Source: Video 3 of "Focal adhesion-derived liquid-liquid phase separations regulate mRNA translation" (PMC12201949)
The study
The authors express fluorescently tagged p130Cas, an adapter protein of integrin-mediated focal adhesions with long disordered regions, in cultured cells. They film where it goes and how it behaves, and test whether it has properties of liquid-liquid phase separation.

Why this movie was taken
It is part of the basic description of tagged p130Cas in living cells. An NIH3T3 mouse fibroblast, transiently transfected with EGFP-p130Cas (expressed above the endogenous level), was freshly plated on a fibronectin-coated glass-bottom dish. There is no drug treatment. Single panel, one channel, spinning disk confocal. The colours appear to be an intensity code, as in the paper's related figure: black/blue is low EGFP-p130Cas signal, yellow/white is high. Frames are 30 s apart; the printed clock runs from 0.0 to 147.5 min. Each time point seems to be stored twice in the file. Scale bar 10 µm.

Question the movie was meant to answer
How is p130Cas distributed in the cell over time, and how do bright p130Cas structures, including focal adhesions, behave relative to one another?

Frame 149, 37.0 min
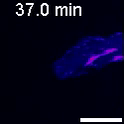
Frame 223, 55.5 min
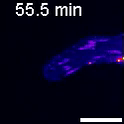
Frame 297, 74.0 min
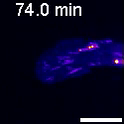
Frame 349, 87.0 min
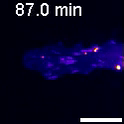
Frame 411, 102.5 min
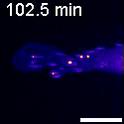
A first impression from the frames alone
Two puncta meet and become one larger, round, lasting body. Seen: two separate puncta at 63 min are replaced by one broader compact body by about 65 min, which remains single to 74 min. Established: coalescence and rounding are expected of liquid-like droplets. Inference: this is the movie's best candidate fusion. Saturation and possible loss of one partner from focus or view limit the claim.

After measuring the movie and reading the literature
Two adhesion-protein droplets fuse into one
In one event in one crawling mouse fibroblast, two bright droplets of the adhesion protein p130Cas touch, form a dumbbell and become one round body within about a minute. This is ordinary liquid-like behaviour that the source paper already shows for another pair.

p130Cas is a scaffold protein of focal adhesions, the sites where a cell grips its substrate. When overexpressed it also gathers in bright round bodies that leave adhesions. If these are liquid, two that touch should flow together and round up. This report concerns one event in one cell.

The decisive tests cannot be run: there are no raw z-stacks, no fast imaging and no FRAP of this pair. What follows comes from one display-coded plane.

The event is real. A resident droplet sits beside an adhesion patch at the lower right edge of the field. A smaller one enters from the edge at 61.5-62.5 min. They close from 4.9 to 3.2 pixels, form a dumbbell at 64.0 min, are one compact body at 64.5 and round at 65.0 min. Aspect ratio falls 1.91, 1.19, 1.03.

The first reader's refutation test was whether the joined body holds only one partner's signal. For the first four time points it does not. Across five clip levels the merged body holds 0.92-0.98 of the pair and 1.56-1.71 of the larger partner. Area goes from about 12 + 8 to 15.5-17 pixels, near volume conservation. Such a jump occurred in 1.6% of 249 steps of isolated droplets. The same area test gives a like answer on the one fusion in Video 2.

Several results speak against or weaken this. The "larger and lasting" part is weak: by about 69 min the body is only 1.10-1.25 times the larger partner, later recovering. The capped aperture sum is not conserved. A two-body fit does not discriminate, since it also favours two for lone droplets. In Video 4, two of two apparent contacts part again. One droplet passing through the plane therefore stays possible, at about 11%.

The best explanation is still coalescence of two condensates. Fusion is seen within optical limits; liquidity of this pair is inferred, helped by the paper's FRAP and hexanediol data.

The finding is ordinary. The paper states that spots merge into a single circular droplet and shows it in Figure 1C and Video 2. No panel of Figure 1, its supplement or Figure 2 shows this pair. Purified Cas droplets are also known.

One modest lead remains. This pair fused in about 1.5 min, whereas the Video 2 pair lingered for over ten minutes before rounding in one frame. Two timed fusions are too few to claim a barrier to contact, and its cause is untested. Fast imaging of unsaturated z-stacks would test both points.

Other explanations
1. One droplet slid over or under the other, or left through the plane or the field edge (1.2 µm away), about 11%. For: size falls to 1.10-1.25 of the larger partner by about 69 min; droplets can move several px per 30 s; Video 4 contacts part again. Against: fitted intensity and area rise together at contact and hold for four time points, and no separate second body was resolved for about 6 min. Temporary overlap in depth is not fully excluded.

2. Two bodies stuck side by side below resolution, about 3%. Against: aspect ratio 1.03 at 65.0 min and round in most later frames. The two-body fit is not decisive.

3. Codec, saturation or splice artefact, below 1%. Against: smooth positions over consecutive time points, constant background.

4. Merging into a focal adhesion rather than with a droplet. The resident body sits against a bright patch at the field edge, so this may be part of what the authors' legend calls merging back into an adhesion. The merged body later moves about 6 px away as a free round droplet, so droplet-droplet fusion is still the better description.

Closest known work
PMC12201949 (source, opened in passages; Figure 1C) is the nearest: same protein, cells and behaviour. What is left as new is only a second example, with an approximate intensity and volume balance, and a shorter time side by side than the Video 2 pair.

PMC8791637 (opened in passages): purified phospho-Cas/Nck/N-WASP and FAK droplets that are spherical and recover in FRAP. In vitro; my word search found no droplet-fusion measurement for Cas droplets.

PMC8924231 and PMC11788481 (listing only, not opened): modelling of how maturation or slow sticker exchange alters or arrests condensate coalescence. Not about p130Cas.

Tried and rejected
- Capped aperture sum as a mass test: loses about a quarter on merging; it goes against conservation as it stands, and the display ceiling makes it indecisive.
- One-body versus two-body fit as proof of one body: rejected, because it also prefers two for lone droplets.
- A lasting size gain as evidence: mostly rejected, because size drops back at 68.5-70.5 min and the later rise cannot be credited to this event.
- Whole-frame focus change or bleaching: signals steady over 64-71 min.
- Fits close to the field edge (61.0, 61.5, 82.5 min) and fits at the amplitude bound were not used.
- Tracing the incoming droplet's origin: a bright spot sits at the edge on and off from about 53 min, but identity outside the field cannot be known.

